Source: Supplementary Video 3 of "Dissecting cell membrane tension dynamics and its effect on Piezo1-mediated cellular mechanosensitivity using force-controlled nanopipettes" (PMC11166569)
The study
The authors press a hollow cylindrical pipette (2 µm opening, on a fluidic force microscopy cantilever) onto adherent human foreskin fibroblasts (HFF-1) with a set force, and can also apply suction through it, to study membrane tension and the cells' response to mechanical stimulation.

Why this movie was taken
It accompanies measurements at indentation forces above the 2-50 nN used in the main series. Green is Cal520, a calcium dye loaded into the cells (brighter when calcium rises). Red is SR101, a dye that does not cross intact membranes; it fills the pipette solution and serves as a check for membrane rupture. Green and red appear as separate frames rather than merged; their exact order in the file is unsure. The calcium-imaging setup is an inverted fluorescence microscope with a 40x objective at 37 °C. The exact force, whether suction was applied, any drug treatment, the frame interval and the scale are not stated for this movie.

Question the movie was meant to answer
Does the calcium signal in the cells change when one is indented with high force, when and where, and does the red dye enter the cell?

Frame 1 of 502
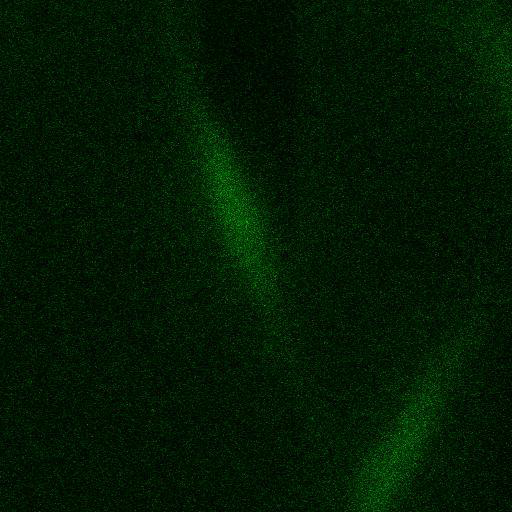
These human foreskin fibroblasts appear to be at low, resting calcium: Cal520 is only faintly above background, with no bright spot or front in any cell. Two spindle-shaped cells lie in view, one near the centre and one cut off by the lower edge, with a hint of a third at the upper corner. In both, the signal is strongest along the cell body and fades into the thin processes, probably because the body is thicker and holds more dye, so this gradient need not mean higher calcium there.

Fibroblasts generally hold cytosolic calcium near 100 nM, roughly ten-thousandfold below the medium, by pumping it out of the cell and into the endoplasmic reticulum. Pressing on the membrane and the actin cortex beneath it could open mechanosensitive channels such as Piezo1, trigger release from stores, or tear the membrane. The first two can raise calcium in an intact cell; a tear would also let SR101 in from the pipette, so the two dyes together help separate signalling from wounding.

A dim band beside the central cell may be the cantilever's shadow, which would make this cell the likely target, but contact cannot be judged here. This single Cal520 frame is the baseline, and says nothing yet about SR101 entry.

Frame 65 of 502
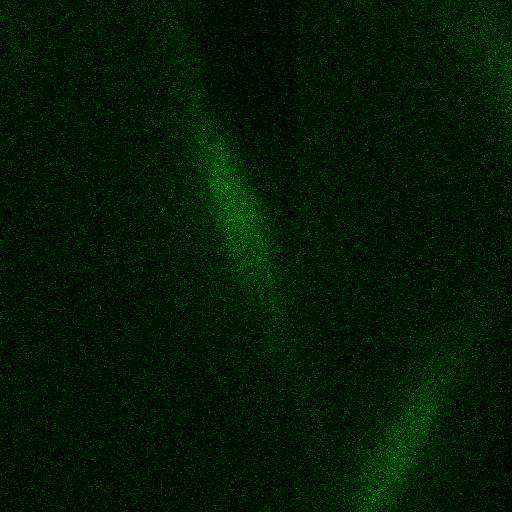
The central fibroblast is probably already being pressed, while its calcium stays at rest. A small notch of lower Cal520 develops in the lower half of its body from about frame 30 and is roughly a fifth dimmer than at the start by frame 65, although the body just above and the process just below keep their brightness. A pipette squeezing cytoplasm out of the contact would leave such a notch; the shadow of a descending tip could add to it. Because it deepens gradually, the load or the tip's approach is probably still advancing. A true local fall in calcium is less likely, since diffusion would blur so small a dip.

Elsewhere Cal520 is steady in the central cell and its neighbour by the lower edge, so pumps and leaks seem balanced. Neither cell shows the spontaneous calcium transients that cultured fibroblasts sometimes produce, which makes any later rise easier to tie to the pipette.

If the notch is contact, this degree of deformation does not yet open enough channels, empty stores or tear the membrane enough to raise calcium detectably. SR101 entry remains untested because only Cal520 frames have been seen.

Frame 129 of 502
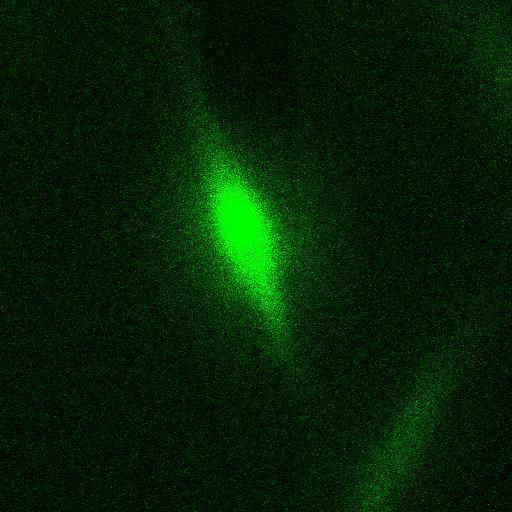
The central fibroblast is now responding with a large, sustained calcium rise that starts abruptly at one place and spreads. Cal520 is at rest at frame 76, begins to rise at frame 77 and more than doubles locally by frame 80, exactly where the notch of dim cytoplasm had been deepening in the lower half of the body. The first bright patch is a ring around a dimmer centre, which fits a pipette holding cytoplasm aside while calcium floods the rim around it. Calcium then climbs through the rest of the body and into the lower process, the nearer of the two, while the upper process changes little.

The local start points to entry or release at the contact, through channels such as Piezo1, store release, or a membrane tear. The sudden start after a slow deformation suggests that a threshold was crossed, which any of these could produce. The continued climb without decay suggests a source that outpaces the pumps, which makes a tear more plausible than before, though SR101 has not been shown.

The brightest zone shifts to mid-body, where the resting cell was already brightest and so probably thickest; the display is saturated there and hides the true peak. The neighbour shows no clear rise, so no signal has detectably passed between the cells.

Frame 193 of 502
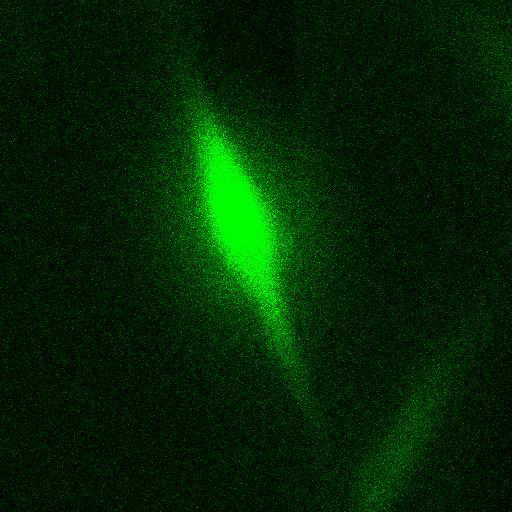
The central fibroblast keeps gaining calcium, and the rise now extends into the upper process, which had changed little before. The saturated Cal520 zone lengthens step by step, mostly toward the upper end and away from the site where the signal began, because that site lies low in the body; the lower process also becomes visible farther toward its tip. No clear decay is seen in between.

The spread is graded and slows with distance, with no sharp travelling front. Relative to each place's own resting signal, the rise is smaller the farther a place lies from the start, and points equally far along the two ends have both risen by about three- to fivefold. The lag is therefore probably a real delay in calcium, although the thin processes also hold less dye and glow from the bright body adds some signal near it. This fits calcium spreading from a steady local source against cytosolic buffers and pumps better than a self-propagating wave of store release, though the unknown frame interval leaves its true speed open. The broadening of the bright body is probably increasing signal and out-of-focus glow, not swelling.

A persistent channel-mediated influx or an unsealed tear could both sustain this, and SR101 is still unseen. The neighbour remains at rest, so the response stays confined to one cell.

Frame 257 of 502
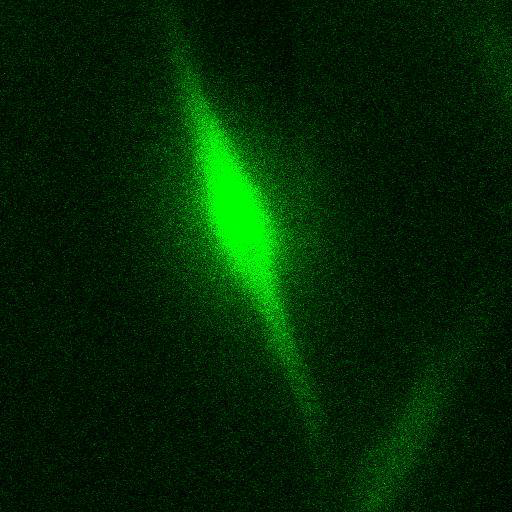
The central fibroblast's calcium rise is now evening out along the cell, with most of the visible gain in its processes. Cal520 brightens gradually up the upper process, now traceable to the edge of the view, and farther toward the lower tip. The saturated body barely grows, and the unsaturated glow around it no longer strengthens, which suggests the body's signal is close to a plateau.

Calcium, partly carried by mobile buffers and the dye itself, is probably diffusing outward from the body, although entry or store release within the processes could contribute. The plateau could mean that influx is nearly matched by pumps and outward spread, or simply that Cal520 is almost fully bound and cannot report a further rise.

The cell shows no recovery toward rest, so calcium clearance has not overtaken supply. The body also shows no obvious dye loss, as a large open tear might cause, but saturation could hide some, and SR101 remains unseen. The neighbour stays at rest.

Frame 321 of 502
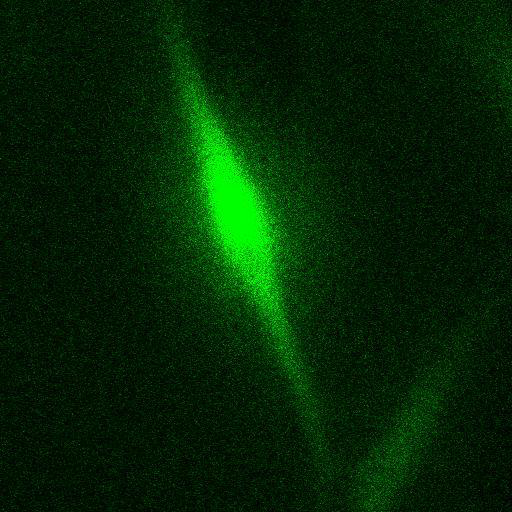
The central fibroblast's body passes its peak and begins a slow decline. The saturated Cal520 zone shrinks by about a quarter, from both ends toward mid-body, and the glow around it weakens by roughly a tenth, as does the unsaturated lower body. The processes stay bright, and both can be followed a little farther toward their tips.

Calcium supply to the body has probably fallen just below removal by pumps and outward spread. Channels may be inactivating, stores running down, or a tear resealing. In laser-wounded cells, the calcium maximum has been taken to mark the moment the hole closes (PMC7895973), but a peak flattened by saturation cannot date such an event here. Dimming in the body while the far processes still gain suggests that part of the change is redistribution along the cell.

The neighbour's Cal520 holds steady to within a few percent, which argues against bleaching as the main cause, although leakage of dye through a damaged membrane would also dim the body. The central cell remains far above rest, the neighbour shows no response, and SR101 entry is still untested.

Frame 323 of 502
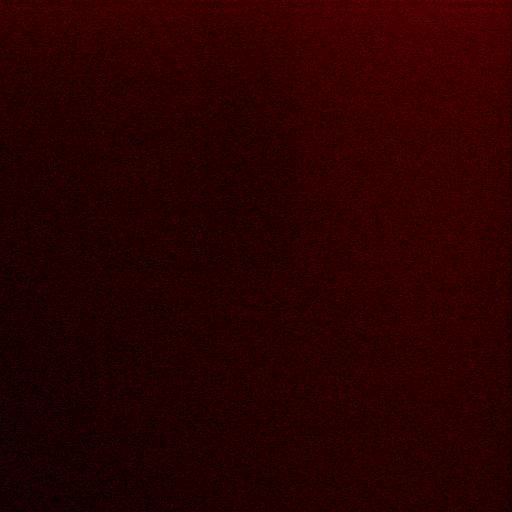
The central fibroblast shows no detectable SR101 uptake here: the dye gives only a weak, diffuse glow, with no cell-shaped signal or local spot where its calcium rise began or where its body lies. The movie has switched dyes, so the loss of Cal520 signal is not calcium recovery.

The glow strengthens toward the upper right corner and probably comes from out-of-focus dye in the pipette system or from background, not from cells. A darker band with a straight edge reaches down over the central cell's body, which fits the cantilever's shadow and supports this cell as the target.

Without uptake, a large, lasting tear would become less likely and channel entry or store release more so. That holds only if these frames follow the calcium rise; the SR101 series may instead restart before indentation, making this a baseline. A small or quickly resealed tear could also admit calcium while too little SR101 enters to see.

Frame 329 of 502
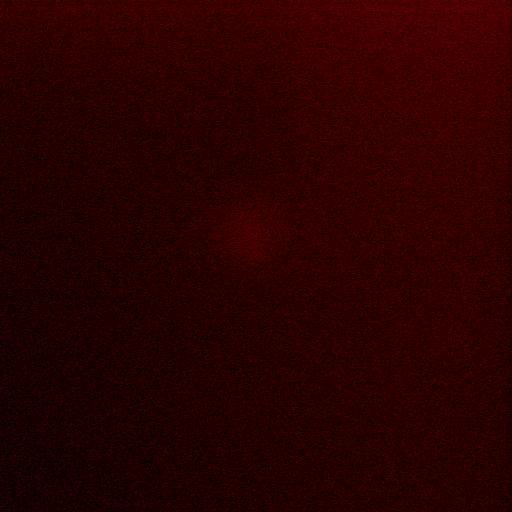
SR101 is starting to leave the pipette over the central fibroblast's body. The dye is absent at first, just detectable at about frames 325-326, then brightens with each frame into a soft, rounded patch. It appears beside the place where this cell's calcium rise began, which ties that site to the pipette opening.

The patch is about as wide as the cell and fades smoothly past its borders rather than following its spindle shape, and the processes show no SR101. Dye escaping from the pipette mouth, because pressure was applied or the rim does not seal, explains this best. The study's recording labelled as an intact cell also begins with a round glow at the pipette, whereas in the one labelled as ruptured SR101 lights up the outline of the cell itself. Dye passing through a local tear into the thick body cannot be excluded this early, when a filled cell might still look like a spot.

Whether the dye's appearance follows the calcium rise or coincides with its onset remains unclear, because the two dye series may not share a timeline. No other cell shows uptake.

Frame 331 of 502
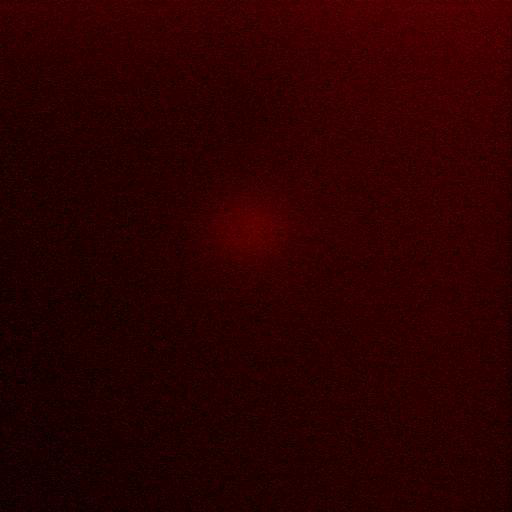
SR101 keeps gathering at the pipette over the central fibroblast's body, without showing that dye is inside the cell. The patch brightens and widens slightly with each frame as a smooth, round glow that ignores the cell's long axis. The fibroblast's processes remain without detectable SR101, as do the other cells.

The round form fits dye leaking from the pipette mouth into the medium and spreading equally in all directions. A tear feeding dye into the thick body could add to this gain. SR101 is small and usually diffuses readily through cytoplasm, so dye inside should in time stretch along the spindle-shaped cell; it may simply be too early for that, with dye in the thin processes still too faint to see. Rupture therefore remains possible, no more certain than before.

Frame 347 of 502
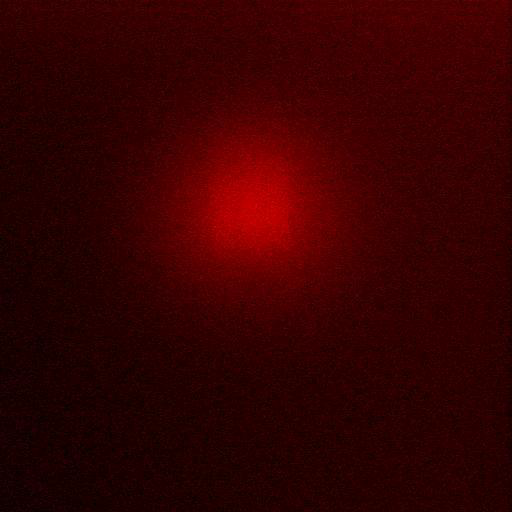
SR101 is accumulating around the pipette over the central fibroblast, and its spread looks more like dye escaping into the medium than dye filling the cell. The glow brightens steadily and broadens together, without sharpening, which argues against a pipette spot merely coming into focus. It is nearly round, reaches well beyond the cell's narrow width, and is no stronger along the lower process than at the same distance on the other side of the pipette.

The brightest part also extends back from the contact, but along the straight axis of the cantilever and not along the tilted cell body. The cantilever, dark at first against the background, probably now reflects light from the dye beneath it or shows dye of its own, so this shift does not indicate filling of the cell.

Dye inside the thick body could still hide under the glow, and a tear is not excluded. No other fibroblast takes up detectable dye.

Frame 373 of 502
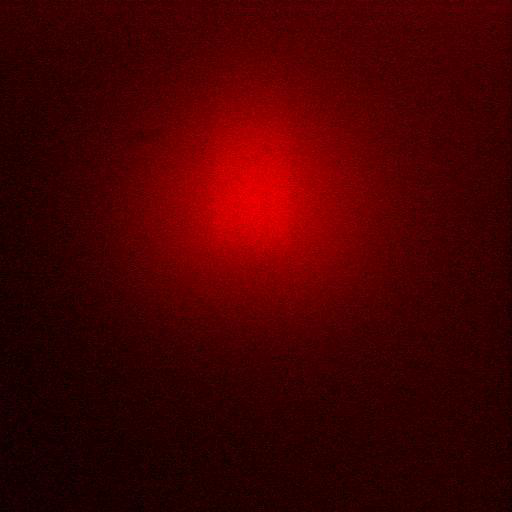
SR101 continues to build up around the pipette site over the central fibroblast, still without the shape of the cell. The signal brightens throughout. Its core has straight, parallel sides and a blunt lower end at the contact, unlike a spindle-shaped cell, and it lengthens along the cantilever. It probably follows the hollow cantilever, which could reflect SR101 light or hold dye in its channel.

The broad, round halo keeps widening far past the cell's borders, as expected for small dye molecules leaking steadily from one point and diffusing through the medium. Its slow, prolonged gain does not require trapping inside the cell: light is collected through the whole depth of fluid, so the glow from a continuing leak keeps growing. The processes and neighbouring cells show no distinct SR101, so filling of the whole cell looks unlikely, while a local tear under the glow remains possible.

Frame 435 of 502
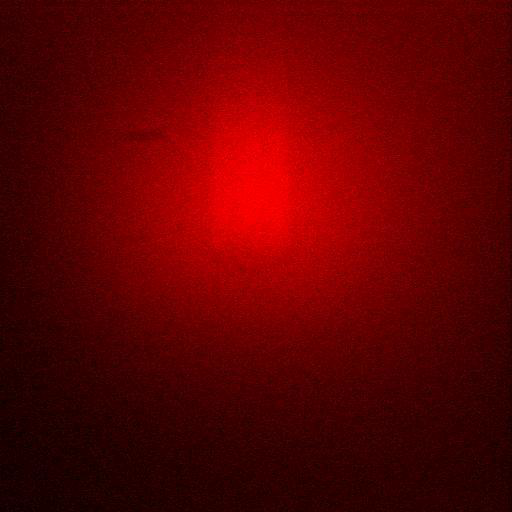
The SR101 signal keeps growing around and beyond the central fibroblast without revealing dye inside it. The added signal has the geometry of the cantilever and surrounding medium. The bright core keeps the same straight sides and blunt lower end while lengthening only along the cantilever's axis, and the diffuse halo, about a third wider than at frame 373, spreads far past the cell's borders. SR101 is probably leaking from the pipette and building up outside the cell, with the cantilever reflecting its light or adding dye from its own channel. Scattered light from a brightening source alone would brighten the halo without widening it, so it explains less.

Neither the fibroblast's processes nor its neighbour takes on an SR101 outline. The lower process, which stood out clearly in Cal520, adds nothing measurable to the halo over it. A tear is still possible, because dye inside the thick body would be masked by this glow. The rise is gradual, with no jump to mark a sudden rupture, so the calcium response cannot yet be assigned to wounding.

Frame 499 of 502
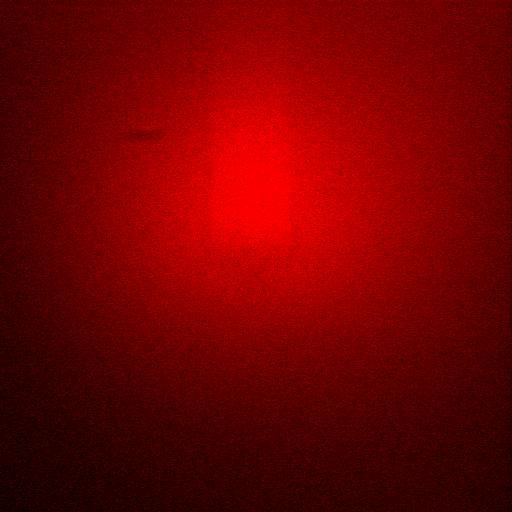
The central fibroblast still shows no SR101 of its own as the movie nears its end. The dye signal around it keeps rising slowly, with a broader, brighter halo that crosses the cell's borders and now lifts the whole field, including the area over the neighbour. The straight-sided core also continues to brighten and lengthen along the cantilever, with more of it saturated. Continued leakage from the pipette into the medium remains the likeliest source. If so, the pipette rim probably does not seal tightly against the membrane, so dye can escape sideways without crossing it.

Neither the fibroblast's processes nor its neighbour stands out from this glow, whereas a lasting tear would be expected to let SR101 spread along the spindle-shaped cell. That weighs against large-scale filling, but dye inside the body would be masked, and a small or resealed tear cannot be excluded.

The calcium rise was therefore strong, began locally and stayed within one cell, but whether channels, stores or wounding supplied it remains unresolved.

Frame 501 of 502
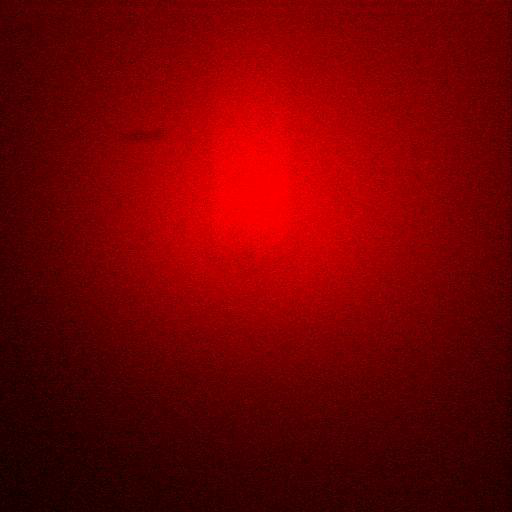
The central fibroblast shows no detectable change over these last frames: SR101 holds the same straight-edged core and broad halo, with differences no larger than frame-to-frame noise, and no cell body or process emerges as a dye-filled outline. The interval is too short to tell whether the earlier slow gain has stopped, and saturation would hide any further rise in the core.

The movie therefore ends with dye around the pipette site, probably outside the cell, and no clear evidence of dye within it. Widespread filling through a lasting tear looks unlikely, but a small or briefly open breach beneath the glow remains possible. Such a breach could pass enough calcium to saturate Cal520 while admitting too little SR101 to see, because calcium enters down a very steep gradient. The cell's strong, locally started calcium rise thus fits mechanosensitive entry, store release or minor wounding.

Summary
A resting fibroblast keeps cytosolic calcium very low by pumping it out and into stores, so any opened channel, store or membrane breach can raise it quickly. From about frame 30 a small notch of dim Cal520 deepened low in the central cell's body, probably cytoplasm squeezed aside by the pipette, while calcium stayed at rest. At frame 77 calcium rose abruptly at that spot, first as a ring around the notch. By frame 129 the rise had spread through the body and into the lower process, and by frame 193 into the upper one. The spread was graded and slowed with distance, which fits sustained local supply and buffered diffusion better than a sharp regenerative wave. The body neared a plateau by frame 257, or Cal520 and the display saturated, and dimmed slightly by frame 321 while the processes stayed bright. The neighbour never responded. The SR101 frames run from 322. Dye appeared at the pipette near frame 325 and grew until the end, with the cantilever's straight-sided form and a round, widening halo that fits a steady leak diffusing through the medium, so it was probably mostly outside the cell.

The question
The movie answers this partly. Calcium clearly changes: it rises in the central fibroblast at frame 77, starts locally, involves the whole visible cell by frames 193-257 and does not return to rest by 321. The notch at the starting point makes indentation the likely cause, with contact probably tens of frames before the rise; the force is not shown. SR101 entry is unresolved, but widespread filling looks unlikely: frames 325-502 show no cell outline, and the lower process adds nothing measurable to the halo. The pattern resembles the study's recording labelled intact, where a round glow also forms at the pipette, more than the one labelled ruptured, where SR101 outlines the cell. The calcium is less reassuring: the intact example lost about half its rise by the end of its calcium series, while the ruptured one and this cell stayed high, though saturation and unknown frame intervals limit that comparison. A small or resealed tear could hide beneath the glow. The two dye series may not share a timeline, so dye appearance cannot be matched to calcium onset.

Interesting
First, deformation seemed to precede calcium: the notch deepened slowly over about 45 frames, then calcium rose within a frame or two (frames 30-80). This suggests a threshold, either for channel opening or store release or for a tear. The order is fairly certain, but the notch as contact is an inference. Recording the force trace with the images, and repeating with Piezo1 blocked or without external calcium, would test it.

Second, calcium appeared in the lower process before the upper one (frames 86-193), but places equally far from the starting point rose at about the same time. The order therefore probably reflects where the pipette pressed, not a difference between the processes. Confidence is moderate, because the body is saturated. Indenting the opposite end, with a lower-affinity ratiometric indicator, would test it.

Third, the neighbour stayed at rest despite the strong response, and its steady signal argues against bleaching as the reason the central body dimmed late. Probably too little ATP or another messenger reached it, or the cells were not coupled; in the study's ruptured-cell recording, cells next to the target did brighten later. I am confident no clear rise is visible, less so of the reason. Indenting touching pairs, and adding ATP to check that neighbours can respond, would separate these.

